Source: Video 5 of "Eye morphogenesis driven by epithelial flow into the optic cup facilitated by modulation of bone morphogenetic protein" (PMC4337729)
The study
The authors use live 4D microscopy of zebrafish embryos to follow cells while the optic vesicle becomes the two-layered optic cup, and test how BMP signalling affects this.

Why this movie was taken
It is a control embryo (rx2::GFPcaax line, membrane GFP in retinal stem and progenitor cells) injected with H2BGFP RNA, which labels nuclei mosaically (grey). Dorsal view, single panel, same recording as Video 4: imaging from 16.5 hours post fertilisation, one frame per 10 min. Coloured spheres are cells tracked by hand backwards in time from the presumptive ciliary marginal zone (CMZ), the distal rim of the retina that houses its stem cells. Tracks are shown as a maximum projection, so a sphere need not sit on a visible nucleus. Colours run dorsal to ventral by track end position; tails show recent positions. No scale bar or clock is printed.

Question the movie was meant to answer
Where in the optic vesicle do the cells of the presumptive CMZ come from, do they start mixed with other cells or grouped, and how do they move?

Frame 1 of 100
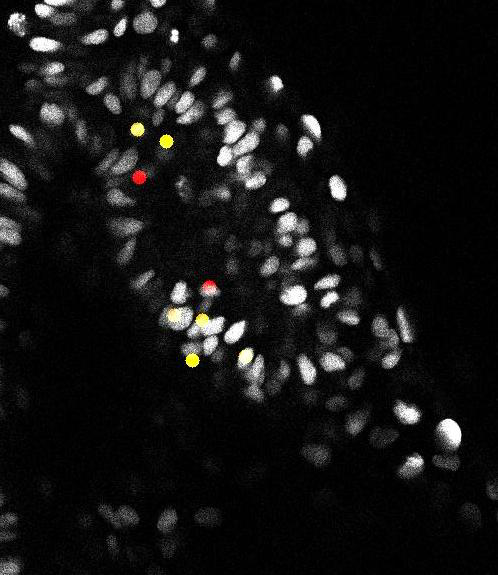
The forming zebrafish eye is still an optic vesicle, a flattened, two-layered epithelial pouch evaginated from the forebrain. One layer faces the surface ectoderm, where the lens forms, and the other faces the brain. Over the next hours the pouch becomes a cup: the lens-facing layer bends inward as neural retina, and in other studies many cells of the brain-facing layer move around the rim to join it, while the remainder spreads as retinal pigment epithelium. The rim's CMZ will later house the retinal stem cells. Backtracking from it asks where those cells begin, and whether as a group or scattered among others.

At about 16.5 hpf, elongated H2BGFP nuclei line up side by side in curved rows, as expected of a pseudostratified epithelium. Dark gaps may simply be unlabelled cells, since expression is mosaic. Eight tracked precursors lie in two separate sets, three toward the probable anterior end and five near the posterior edge, mostly on the side I read as brain-facing, away from the future lens. Each set mixes cells coded for different dorsoventral destinations. Because tracks are projected, their layer and true separation in depth remain uncertain, and a single frame shows no movement.

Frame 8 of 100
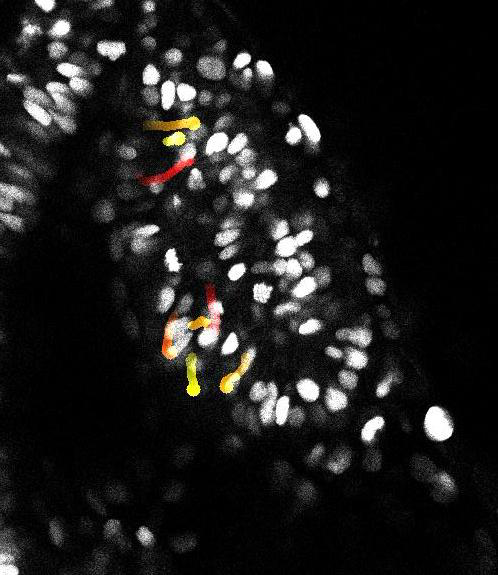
The CMZ precursors have begun to move, and the two sets are heading different ways. Over about 70 minutes, two of the three anterior cells travel laterally, toward the lens-facing side; one sets off early, the other barely moves at first and then speeds up, while the third advances little. Most posterior cells shift toward the posterior margin, though one makes little net progress. Neighbours therefore travel in broadly the same direction at individual speeds. The brain wall beside the vesicle also shifts laterally and forward, less than half as far as the two fast anterior cells, so part of their advance may be shared tissue movement. A bright nucleus outside the vesicle shifts slightly the opposite way, so whole-embryo drift is an unlikely cause.

These paths fit precursors approaching the future rim around both ends of the vesicle, probably as part of the epithelial flow described in other studies (PMC5380436, PMC6395882). Nuclear shuttling along the apicobasal axis could contribute to individual steps. Rough-edged, condensed chromatin between the layers shows that progenitors keep dividing, probably at their apical surfaces, while the sheet rearranges.

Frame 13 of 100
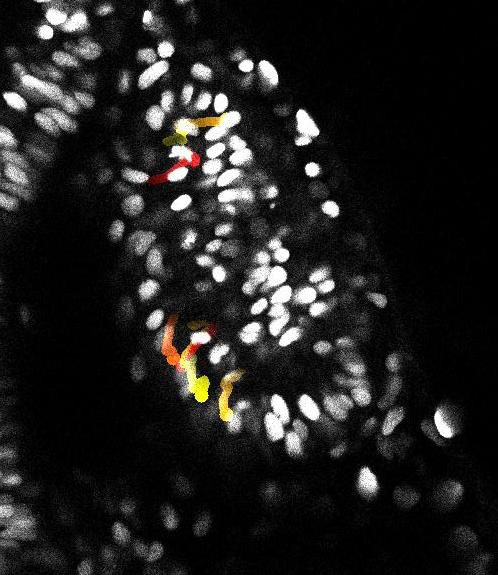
The CMZ precursors are not carried at one steady speed, while the lens-facing layer between them begins to shift toward the brain. Over these 50 minutes each precursor takes its own mix of advance, pause and turn. In the anterior set, the leading cell keeps moving toward the lens-facing side, but its early companion nearly halts and the third gains little. Posteriorly, the cell nearest the lens-facing layer continues backward. Another, which had been moving backward, turns toward the outer, brain-facing edge, while two more advance little. The fifth is obscured by crossing tracks. Bright nuclei of the lens-facing layer meanwhile move brainward by more than a nuclear width, narrowing the space between the two layers, as expected if the future retina is starting to bend inward.

The outward turn may be a nucleus moving from the apical, inner side of the epithelium toward its basal, outer side, rather than the whole cell relocating; without membranes I cannot separate the two. Cell division could explain some pauses and crowding, because rough, condensed chromatin repeatedly appears beside tracked cells in both sets. Projection prevents assigning these mitoses to particular tracks.

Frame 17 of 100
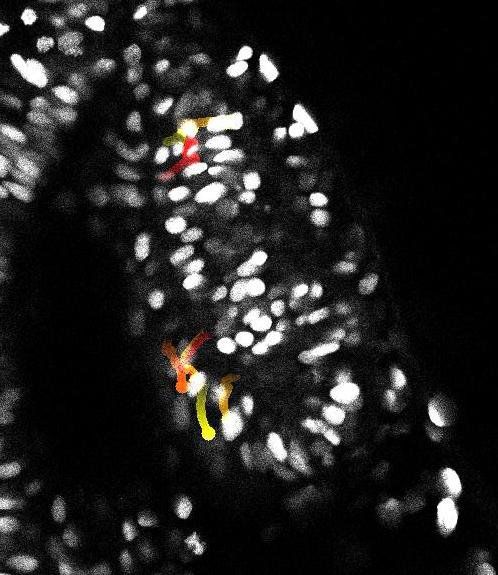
The posterior CMZ precursors now advance more consistently toward the posterior end of the vesicle, while the anterior set largely pauses. Over these 40 minutes one posterior cell moves backward in fairly steady steps. The cell on the brain-facing edge also heads backward, fastest at the end, so its earlier pause was temporary. A bright nucleus between them shifts the same way at a similar pace, whereas nuclei outside the vesicle do not, which favours a local tissue flow over embryo drift or isolated nuclear shuttling. Yet the posterior cell nearest the lens-facing layer, which had been advancing, almost stops, so the flow is uneven.

The lens-facing layer between the sets keeps shifting brainward, by about a nuclear width, while the posterior margin moves backward. The two parts of the epithelium therefore move in different directions, as expected of a sheet that bends inward at its centre while its edge is fed from behind.

Anteriorly, the lead cell stalls, and one companion reverses its sideways course slightly and edges forward. Such small turns could be nuclear shuttling or jostling by neighbours. Both sets stay separate, though crossing posterior tracks may overlap only in projection.

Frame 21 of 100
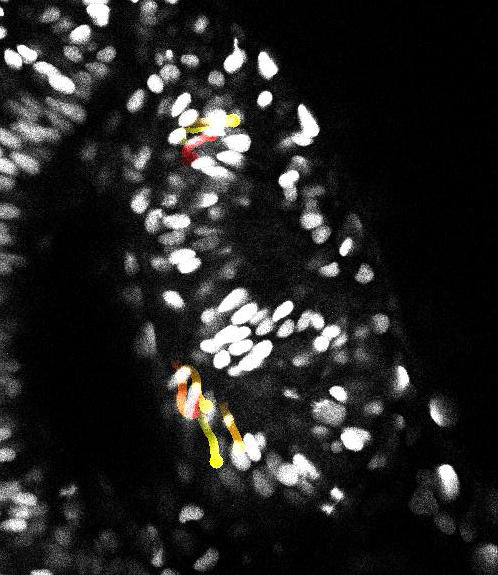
The whole posterior group of CMZ precursors is now flowing toward the posterior end of the vesicle, in step but at different speeds. Over these 40 minutes the leading cell creeps at first and then speeds up. The cell on the brain-facing edge does the opposite, dropping backward quickly before slowing. The cell nearest the lens-facing layer resumes a steady advance, so its near-halt was another pause. Because cells trade pauses but keep one heading, I suspect a shared tissue flow, with nuclear shuttling or crowding setting each cell's pace.

The lens-facing layer still shifts brainward, and a dark space opens between it and the surface layer, probably where its inward-bending cells leave a zone of nucleus-free basal ends next to the future lens. Its elongated nuclei also look more tightly aligned, perhaps from epithelial packing, though a shift in the optical section could contribute.

Anteriorly, the stall has partly ended. At least one companion turns back toward the lens-facing side, though bright nuclei hide the lead cell. The two sets remain apart.

Progenitors still divide during this rearrangement: across the vesicle from the posterior tracks, a rough, condensed nucleus gives way within ten minutes to two compact bars, probably separating sister chromatids.

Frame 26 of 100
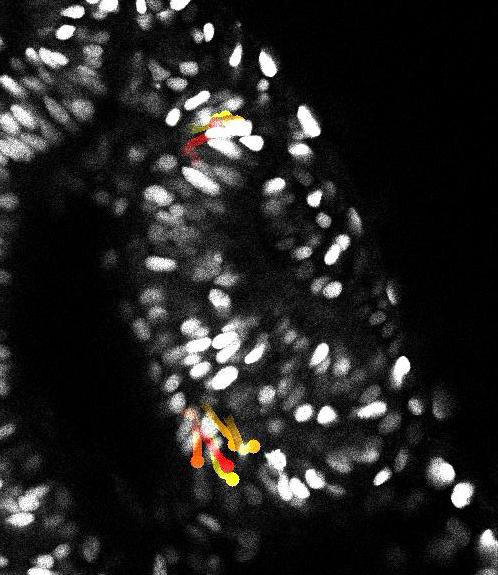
The posterior CMZ precursors are still flowing backward, and the front of the group is now turning toward the lens-facing side, as expected if they are rounding the posterior margin. Over these 50 minutes the leading cell slows and curves laterally, while the cell nearest the lens-facing layer turns laterally and then almost stops. The three behind keep moving backward, two of them veering laterally, so the group bunches near the margin. Untracked nuclei just ahead also shift laterally while surface nuclei stay put, favouring local epithelial flow over embryo drift. The slowing could reflect crowding, or movement in depth that projection hides.

The anterior set gains little, its leading ends partly hidden by bright nuclei, and remains far from the posterior set. A ragged, condensed nucleus now lies just ahead of the posterior tracks, probably a progenitor entering mitosis.

The tight alignment noted between the sets has loosened, so it was probably transient or a change in optical section.

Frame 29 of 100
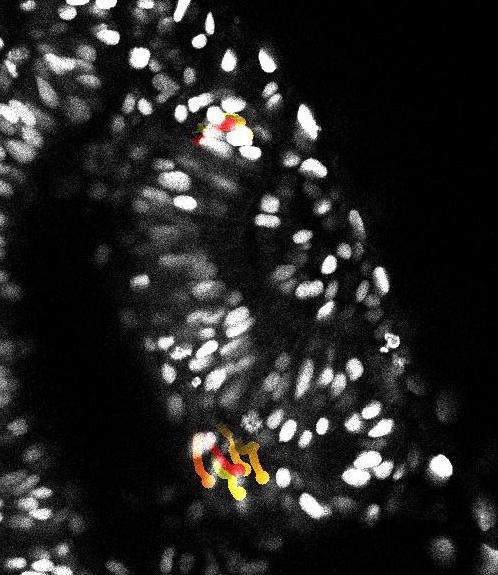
The posterior CMZ precursors keep flowing as a group around the posterior end of the vesicle, but the fast movers have changed. Over these 30 minutes the group advances backward by unequal amounts, with most cells also drifting slightly laterally. The cell nearest the lens-facing layer ends its pause and accelerates backward, and a neighbour also speeds up. The brain-facing cell advances steadily, while the leading cell slows and another almost halts. The earlier lateral turn at the front was therefore partly temporary. An untracked nucleus just ahead also shifts backward while nearby surface nuclei hold position, again favouring local tissue flow; crowding or nuclear shuttling may set individual pauses.

The anterior tails shorten, so those precursors are probably nearly stationary in projection, though bright nuclei hide them.

Division continues: lateral to the posterior tracks, a ragged, condensed nucleus is followed by two compact ones, probably sisters, and another speckled nucleus beside the tracks suggests mitotic entry. At the surface beside the lens, by contrast, a ring of ragged, bright specks appears by the end, more like a dying cell than a dividing one.

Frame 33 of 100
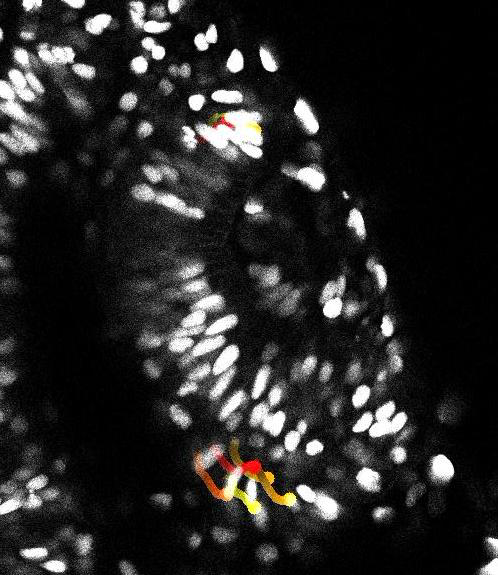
The posterior CMZ precursors are now rounding the posterior margin, turning laterally toward the lens side. Over these 40 minutes all five shift laterally. Two that first ran backward, the foremost lateral cell and the brain-facing one, then turn almost straight laterally. A third stops going backward and edges slightly forward while moving laterally, and only one keeps a steady diagonal course. An untracked nucleus ahead moves the same way while a bright nucleus outside the eye stays put, so I still favour local epithelial flow around the rim, though projection hides movement in depth.

Between the sets, elongated nuclei form a curved fan that continues toward the posterior margin. In its hollow the lens nuclei have gathered into a rounded mass, separated from the retina by a dark, nucleus-free zone. This fits neural retina bending around the lens, although a changing optical section could contribute. Small bright specks and a ring-shaped nucleus at the lens margin suggest that a few cells die there as the lens rounds up. The anterior precursors show little clear progress beneath bright nuclei.

Lateral to the posterior tracks, a smooth, rounded nucleus becomes ragged and condensed, then compact, probably a progenitor passing through mitosis.

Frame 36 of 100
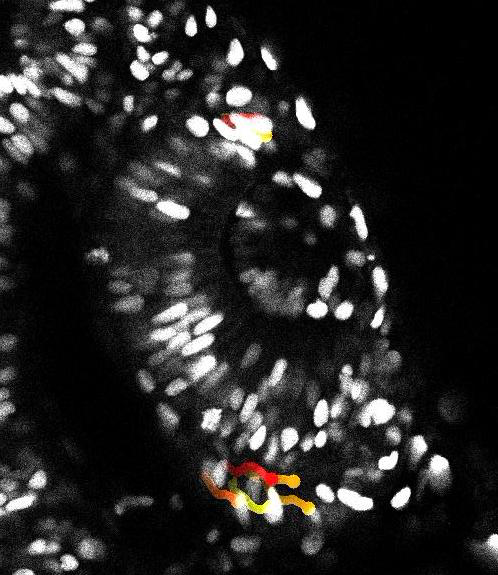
The posterior CMZ precursors keep rounding the rim while the neural retina behind the lens moves the opposite way, so the cup is probably deepening. Over these 30 minutes three tracked cells travel laterally toward the lens side. The two nearest each other go almost in step, and the foremost starts slowly and then accelerates. The brain-facing cell trails at a reduced pace, and its neighbour seems to stall beneath a bright nucleus. Untracked nuclei ahead also slide laterally, whereas retinal nuclei behind the lens shift toward the brain and surface nuclei barely move. This rules out whole-embryo drift as the main cause and fits rim flow coupled to cup bending.

The anterior set gains some ground laterally, so its stall is partly lifting.

On the outer, brain-facing side of the retina near the posterior tracks, an elongated nucleus turns ragged within ten minutes. It probably shifted outward beforehand, as expected of a nucleus moving to the apical surface for mitosis.

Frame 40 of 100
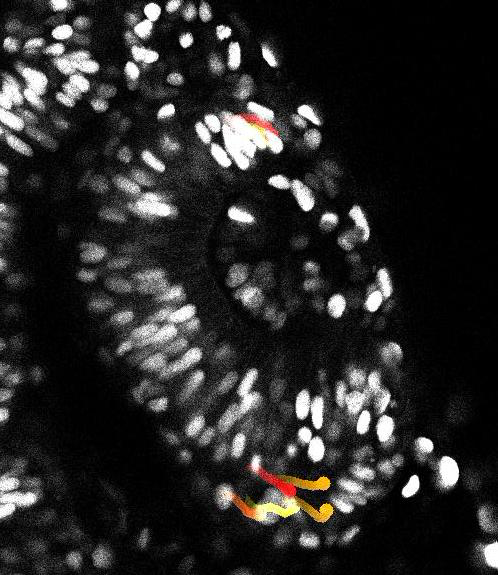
The leading CMZ precursors are slowing as they round the posterior rim, while those behind catch up. Over these 40 minutes the two foremost cells cover most of their lateral distance early. One then creeps on, and the other nearly stalls and hooks slightly forward, as expected of a cell beginning to turn around the edge. Of the followers, one moves fast and then slows, while the other two keep advancing. The stalled neighbour noted earlier is therefore moving again.

A stack of narrow nuclei now lies just ahead of them, probably rim epithelium packing tightly, though a changed optical section could contribute. Crowding there may slow the leaders. The retinal nuclei and the back of the lens still shift brainward, so the cup is probably deepening.

In the anterior set, one precursor moves laterally and curves backward toward the lens, mirroring the posterior turn. Beside it, an untracked rounded nucleus becomes two ragged bars, then two elongated nuclei. The ragged nucleus near the posterior tracks also splits into paired bars, so proliferation continues without visibly halting the flow.

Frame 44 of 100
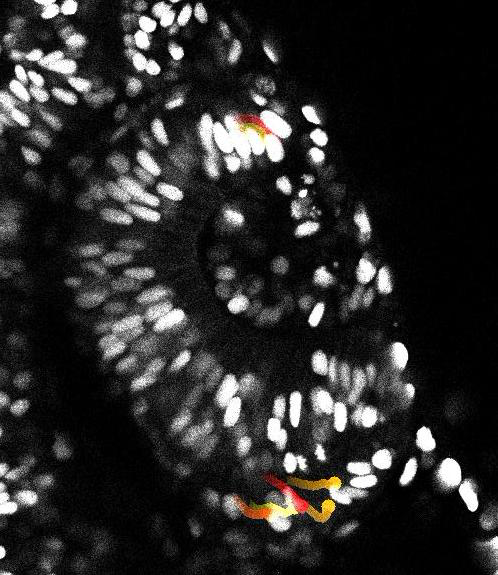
The flow of CMZ precursors around the posterior rim has slowed sharply while the cup keeps deepening. Over these 40 minutes one leading cell still creeps laterally, at about half its previous pace, while the other hardly moves and hooks forward. A follower coded for the opposite dorsoventral destination makes the clearest advance, and the rest gain little, so the group stays bunched behind the stack of narrow nuclei at the rim. Retinal nuclei and the back of the lens still shift brainward by about a nuclear width, so bending continues while the rim flow slows. The anterior precursors also look nearly stationary.

Nearer the lens, posterior nuclei that looked jumbled are now lined up side by side, and the bright anterior nuclei are similarly ordered. The epithelium is probably packing around the lens, though a changed optical section could contribute.

On the retina's outer, apical side, a smooth nucleus becomes ragged, then a narrow plate, probably entering metaphase. Between lens and surface ectoderm, bright nuclear material breaks into specks, more like apoptosis than mitosis.

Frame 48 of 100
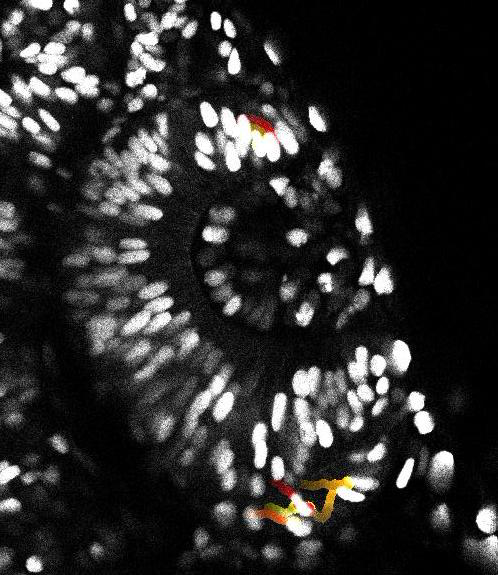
The flow round the posterior rim stays slow, but the hooking CMZ precursor now has clear direction. Over these 40 minutes it keeps moving forward until it meets the other leader, which only creeps laterally. The earlier hook was therefore a sustained course, consistent with a cell turning the edge, although the two may still lie at different depths. The followers gain little, and the untracked nuclei ahead barely advance, so crowding at the rim remains a plausible brake. The anterior set is again nearly still.

The retina keeps reorganising meanwhile. Posterior nuclei become long and radially aligned towards the lens, as expected of a neuroepithelium packing around its curve, and the back of the lens edges brainward. More nuclei fill the retinal edge beside the lens, through cell arrival or a changed optical section.

The fragments between lens and surface ectoderm disperse and largely vanish, supporting apoptosis. A neighbouring nucleus briefly looks hollow, perhaps a dying cell or one engulfing debris.

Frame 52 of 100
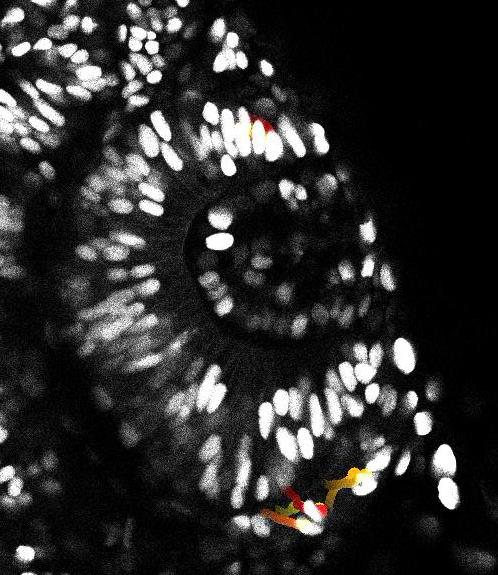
The posterior rim is now shearing: outer cells still creep round the edge while the neural retina beneath slides the other way, as expected of an epithelium rolling over its margin into the cup. Over these 40 minutes the two leading CMZ precursors move together only slightly, laterally and forward; the followers drift laterally, and one stops by the end. Untracked nuclei just ahead advance further and turn obliquely toward the lens, so the path ahead is moving again and crowding there looks less likely as the only brake. Meanwhile posterior retinal nuclei shift brainward and settle from a jumble into a radial palisade, probably epithelial packing, though the optical section may also change.

The anterior precursors stay nearly still. On the retina's outer, apical side beside them, a ragged nucleus compacts into a narrow plate within ten minutes, probably metaphase.

The back of the lens keeps edging brainward, and lens nuclei now line its posterior border more continuously, suggesting the lens is becoming ordered as the cup deepens.

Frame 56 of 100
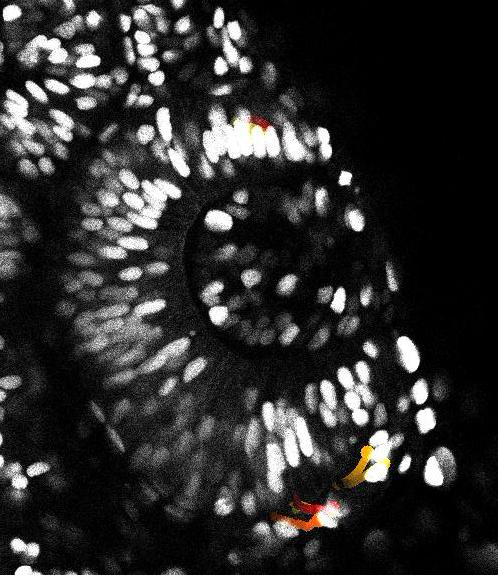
The leading CMZ precursors have resumed their advance and now head mainly forward, from the outer margin toward the lens side of the rim. The pair moves gradually throughout these 40 minutes, with both former lateral tracks bending forward, so the earlier near-stall was not their endpoint. The followers still creep laterally along the back of the margin, so the group is stretching around the curve. Just inside them, bright retinal nuclei slide brainward and tilt into a tighter palisade. This opposite motion again fits an epithelium rolling over its edge, although the back of the lens now barely shifts. The anterior precursors make no clear net progress.

On the posterior retina's outer side, a rounded nucleus becomes hollow, then ragged, probably entering mitosis near the apical surface. Closer to the leaders, another condenses within ten minutes and then disappears from view; division out of the section or cell death could explain it.

Slender nuclei now lie along the outer, brain-facing retinal border, possibly flattening pigment epithelium, but no marker confirms this.

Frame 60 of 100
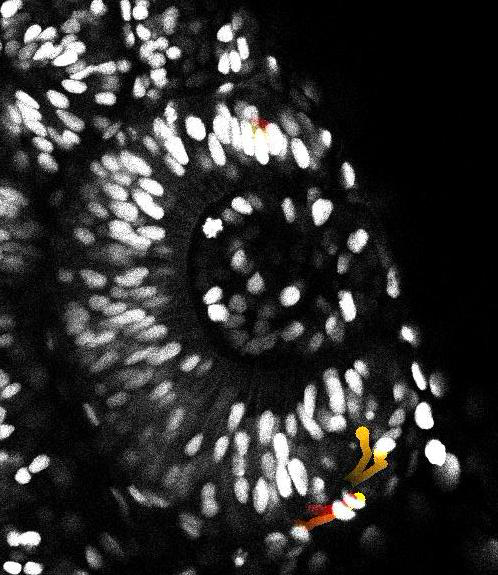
The first CMZ precursor is now curling over the posterior rim into the cup. Over these 40 minutes the leader nearer the retina moves forward and turns slightly brainward, whereas its partner still heads forward and laterally along the rim, so the two tracks fork. The followers still travel laterally behind them; one, previously hidden among the others, appears at their front by the end. Just inside the rim, retinal nuclei keep sliding brainward, so the leader is starting to share the retina's direction, as expected of a cell rolling over an edge. Nearby surface nuclei also edge forward, so local tissue deformation may supply part of that movement. The anterior precursors remain nearly still.

Beside the followers, one bright nuclear mass resolves into two parallel nuclei within ten minutes, perhaps sisters, though overlapping neighbours may simply have separated. At the back of the lens, a smooth nucleus turns ragged and condensed, probably a lens cell entering mitosis. A long, curved nucleus along the retina's outer border supports flattening pigment epithelium, still without marker proof.

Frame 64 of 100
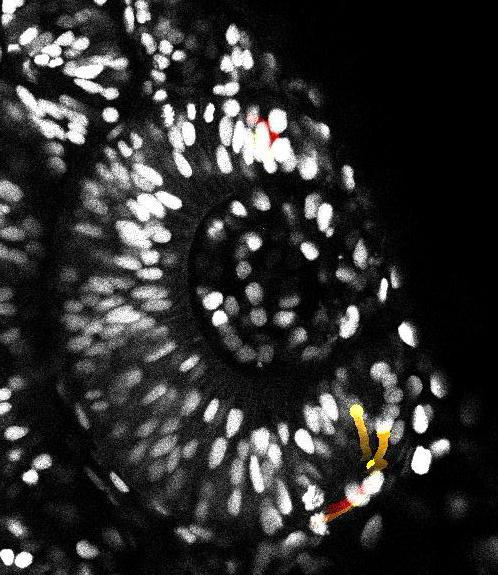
The leading CMZ precursors keep rolling over the posterior rim, and a third cell now rounds the edge behind them. Over these 40 minutes the leader nearer the retina moves steadily forward and slightly brainward. Its partner also moves forward, without a clear brainward turn. The front follower runs quickly laterally and forward for about 20 minutes, then slows and turns forward near the leaders' earlier path. The remaining followers advance more slowly.

Untracked nuclei ahead form an arc curling toward the lens, probably the lip of the rolling epithelium, though a changed optical section could contribute. In the anterior set, one partly hidden track appears to extend laterally and backward, suggesting a brief advance.

Progenitors still divide apically: on the outer side of the anterior retina a narrow chromatin plate gives way within ten minutes to two bars, probably sister chromatids. Beside the posterior followers, a rounded nucleus turns ragged, probably entering mitosis. The ragged lens nucleus compacts into a bar, supporting mitosis there too.

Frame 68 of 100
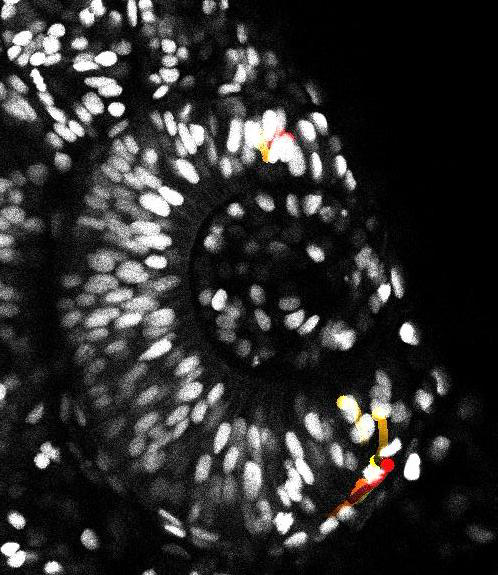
CMZ precursors are still rolling over the posterior rim, and the order within the group is changing as they do. Over these 40 minutes the leader nearer the retina first edges forward, then bends clearly brainward, joining the direction the neural retina took earlier. Its partner advances forward, mostly late, with only a hint of that bend. The follower that had just rounded the edge now almost stops, and one behind it runs laterally and forward, speeding up at the end to pass it in projection. Two untracked nuclei round the margin alongside while a bright surface nucleus holds still, so the rim epithelium is probably moving as a sheet in which individual cells can slip past each other or lie at different depths.

Anteriorly, one precursor's track emerges from beneath bright nuclei and points toward the lens, suggesting some progress there too.

At the lens's lateral posterior edge, a smooth, elongated nucleus broadens and roughens, perhaps entering mitosis, although overlapping nuclei could look similar. The lens and the retina behind it no longer move brainward and even edge laterally, so the rim is moving without visible further deepening here.

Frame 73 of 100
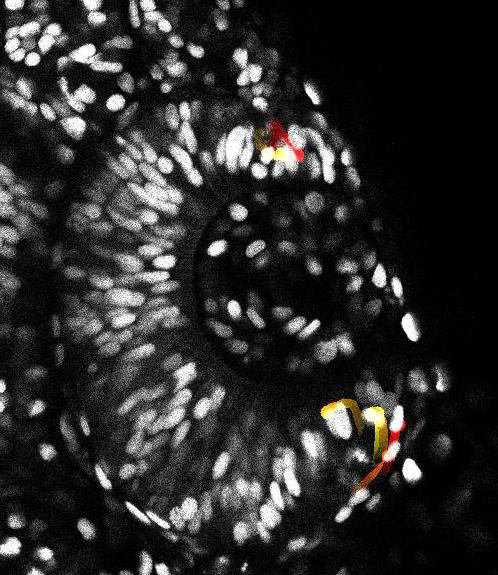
The CMZ precursors are still turning over the posterior rim, but the leaders now move little once inside it. Over these 50 minutes the leader nearer the retina moves brainward and slightly backward, early and then slowly, completing a hook around the edge. Its partner makes a short brainward turn, then nearly stops. The followers keep curving forward along the outer margin; one catches up with the partner in projection, and another slows by the end. Slowing just inside the rim could mean cells are settling there, although movement in depth is hidden.

At the opposite rim, an anterior precursor makes its clearest advance in a while, laterally and backward toward the lens, so both ends of the cup are still closing in.

Beside the posterior followers, a nucleus turns ragged, then compact and irregular within ten minutes, probably a progenitor in mitosis. More slender nuclei line the retina's outer border, consistent with spreading pigment epithelium, though a changed optical section could also reveal them.

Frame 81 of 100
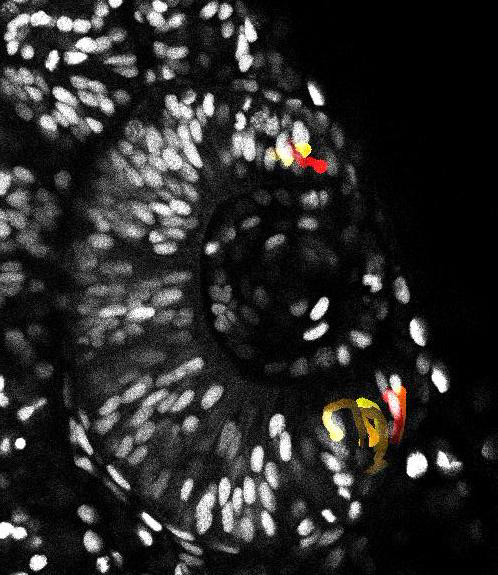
The first CMZ precursors have completed their turn over the posterior rim and now move deeper into the retinal side. Over these 80 minutes the leader nearer the retina slowly reverses course, heading backward away from the lens. A second track, partly overlapping its neighbours, doubles back just behind it, while another cell stays at the lens-facing crest. My earlier idea that cells settle just inside the edge was therefore premature. Moving away from the lens means moving toward the apical side, so nuclear shuttling within an incorporated cell is as plausible as whole-cell travel.

The trailing followers keep running forward along the outer margin and converge near the crest. At the anterior rim, one precursor creeps steadily laterally and slightly backward, and a second emerges beside bright nuclei late on. The retina there and the lens drift laterally too, so much of the sideways creep is shared, but the precursor still gains on the lens, and the anterior end keeps closing in.

A nucleus at the posterior lens edge briefly becomes a ragged bar, probably mitosis; fragments near the lens's lateral edge look more like apoptosis. Lens nuclei increasingly line its periphery, suggesting internal ordering or a changed optical section.

